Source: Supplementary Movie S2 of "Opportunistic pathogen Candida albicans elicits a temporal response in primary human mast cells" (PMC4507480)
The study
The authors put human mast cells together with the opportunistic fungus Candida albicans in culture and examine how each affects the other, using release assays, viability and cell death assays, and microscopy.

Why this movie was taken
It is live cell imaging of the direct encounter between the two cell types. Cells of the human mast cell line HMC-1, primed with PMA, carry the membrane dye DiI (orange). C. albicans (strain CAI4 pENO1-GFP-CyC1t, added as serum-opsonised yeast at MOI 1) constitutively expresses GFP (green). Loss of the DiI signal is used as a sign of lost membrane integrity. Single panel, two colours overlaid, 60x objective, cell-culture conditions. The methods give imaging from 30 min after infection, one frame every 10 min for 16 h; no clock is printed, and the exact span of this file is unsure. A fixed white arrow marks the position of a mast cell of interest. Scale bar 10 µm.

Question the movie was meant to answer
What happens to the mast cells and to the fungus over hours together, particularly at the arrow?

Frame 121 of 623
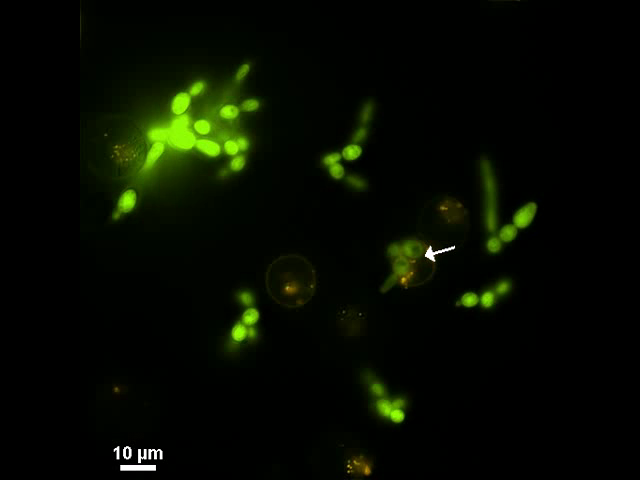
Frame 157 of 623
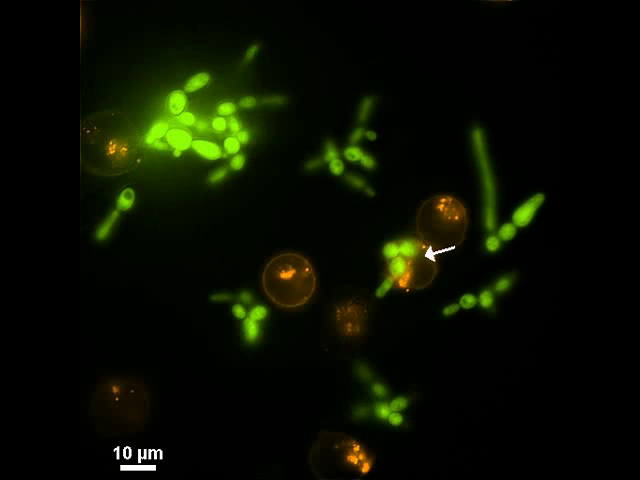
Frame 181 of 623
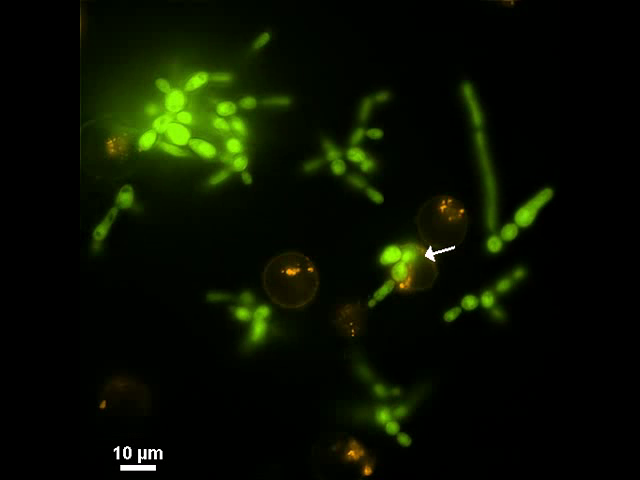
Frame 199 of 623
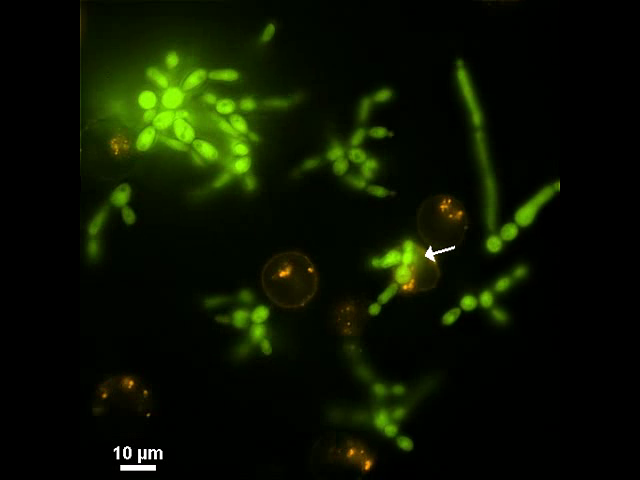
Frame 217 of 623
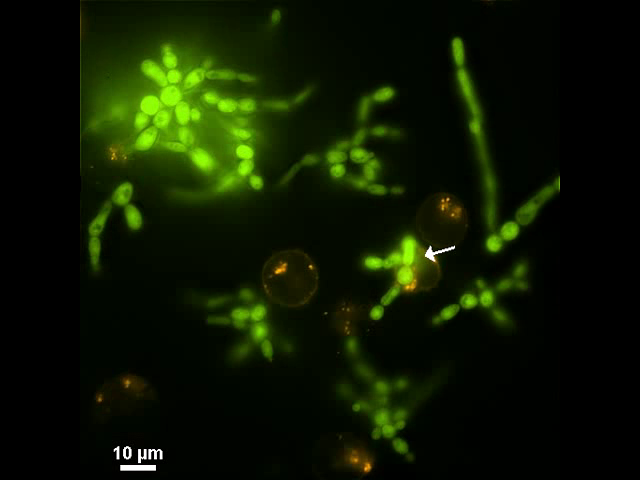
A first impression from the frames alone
Host outlives fungal emergence by hours, then shrinks to a wedge that keeps its DiI membrane for the rest of the usable movie. Seen: fungus protrudes from about frames 103-121 while the far DiI rim stays round to about 253. The cell becomes a smaller wedge by 271 and never re-rounds, yet at each DiI recovery (326, 412, 429, 498, 571) its coarse vesicle cluster is among the brightest in the field. On the six-frames-per-picture reading that is about four hours of tolerance followed by about eight hours as a DiI-positive remnant. Inference: escape and host demise are separable steps, and a shrunken, condensed remnant fits apoptosis-like or mechanical collapse better than swelling lysis. It also means DiI loss would miss this cell's demise.

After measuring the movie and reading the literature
Collapsed mast cells keep their membrane dye
One human mast cell kept a round far side for about four hours after Candida grew out of it and then became a wedge, and all 5 of 5 deformed mast cells I could follow in two movies still carried the membrane dye afterwards, so loss of that dye is a poor sign of cell death here, while the actual moment of death was not measured.

No marker in these movies reports death, so the claims that the host tolerated escape or died by apoptosis are untested. What can be counted is shape, dye and vesicle motion.

In one arrowed mast cell (1 of 1 in S2) Candida bulges out at frame 103 and is outside by 121. With six frames per ten-minute picture, consistent with Fig. 5A, this is about three hours into imaging. The far rim stays a smooth curve to 241-253 and is lost over 259-295, about four hours or more later. The cell then keeps one outline for nearly nine hours. The footprint drops only 10-20%, partly because fungi have left. In S3 the second escape host deforms gradually and could not be timed, so the delay rests on one cell.

The dye result is firmer. All 5 of 5 deformed mast cells, one in S2 and four in S3, are still stained at the end. They include the S3 asterisk cell, deformed at about 481-511 after hyphae reached it, and an early collapser without visible fungus. The paper says rupture was determined by loss of signal, yet its 500-minute panel shows the arrowed cell orange. Against this, two cells not scored as collapsed lost DiI share, one by about a third and one by half; focus and true loss cannot be told apart. Retention therefore holds for the deformed cells counted, not for every cell.

I tried to date demise by vesicle motion. From 253 to 400 the arrowed cell's vesicles are stiller than those of three other cells in 18 of 18 overlapping pairs by two filters. Around escape, 103-157, the answer depends on the filter, 9 of 9 or 4 of 9. The S3 host showed no stilling at escape, 0 of 20 pairs. I therefore withdrew an earlier reading that the cell froze before escape. Secure stilling at shape loss fits later death, but crowding by yeast, or a cell dead soon after escape, also remain possible. Condensation by apoptosis has no positive sign; hyphae cross the cell as it deforms. One focal plane leaves rotation open.

That DiI remains in dead cells is in print (PMC10353338, opened), and fungal piercing and host damage are separable in macrophages (PMC6189146). Left as new are the single timed delay in a mast cell and a count showing that DiI loss misses these deformed cells. This is a new case of a known kind, of moderate to low interest. An impermeant DNA dye with z-stacks over many hosts would decide it.

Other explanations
1. Live host tolerates escape for about four hours and dies at shape loss (first reader): 0.35, contained in the account above as one option. For: round rim to 253; vesicles securely still only from about 253, in 8/8 pairs by both filters. Against: roundness is not viability; coarse filter puts stilling at 103-157 in 9/9 pairs. 
2. Host already dead at or soon after escape, passive round shell: 0.35, likewise. For: coarse filter. Against: fine filter 4/9 at 103-157. The data do not choose between 1 and 2. 
3. Apoptosis-like condensation: 0.1. For: smaller footprint. Against: only 10-20% loss, no blebs or fragments seen, hyphae lie across the cell at 271-295. 
4. Rotation or focal change instead of real shape change: 0.15. No z-stack, cannot be run. Against: stable outline for nearly nine hours. 
5. Lamp or display artefact for DiI retention: under 0.05; share among 7 cells holds. 
6. Video compression causing the frozen texture: 0.1; other cells in the same frames keep changing until about 400.

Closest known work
Nearest for the dye: PMC10353338 (opened) states that DiI is retained in the membranes of dead cells and so overestimates viable cells (zebrafish xenograft). Same caveat; left as new is only its application to mast cells deformed by Candida, against this paper's own readout. 
Nearest for escape versus damage: PMC6189146 (opened): macrophages, hyphal piercing and outgrowth are independent of candidalysin while damage depends on it, so the two are already separable; left is a single-cell delay in a mast cell. 
PMC9246882 (opened): hyphae cross epithelial cells, some without death for at least 90 min, timed with propidium iodide; different host and outside-in. 
PMC3430864 (search abstract only): non-lytic expulsion from macrophages with both viable. 
PMC6284040 (opened): mast cells engulf hyphae; no timing of death after escape in the passages read. 
PMC4888881, PMC4363425, PMC3305454 (opened): macrophage studies, no emergence-to-death delay in the passages read. 
PMC4507480: source, opened.

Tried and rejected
My first version said vesicles were frozen before or around escape. A wider registration search and a finer filter removed this: 3/5 pairs at 55-103 and 4/9 at 103-157. In S3 the escape host was not stiller than the other cells, 0/10 pairs before and after escape, while the visibly collapsed S3 cell was (0.89 at 200-330), so the test works on a known case. Area in a box that included neighbour and arrow was replaced by a masked one. Absolute DiI brightness was rejected because of shared flicker. A strong volume loss was not supported.

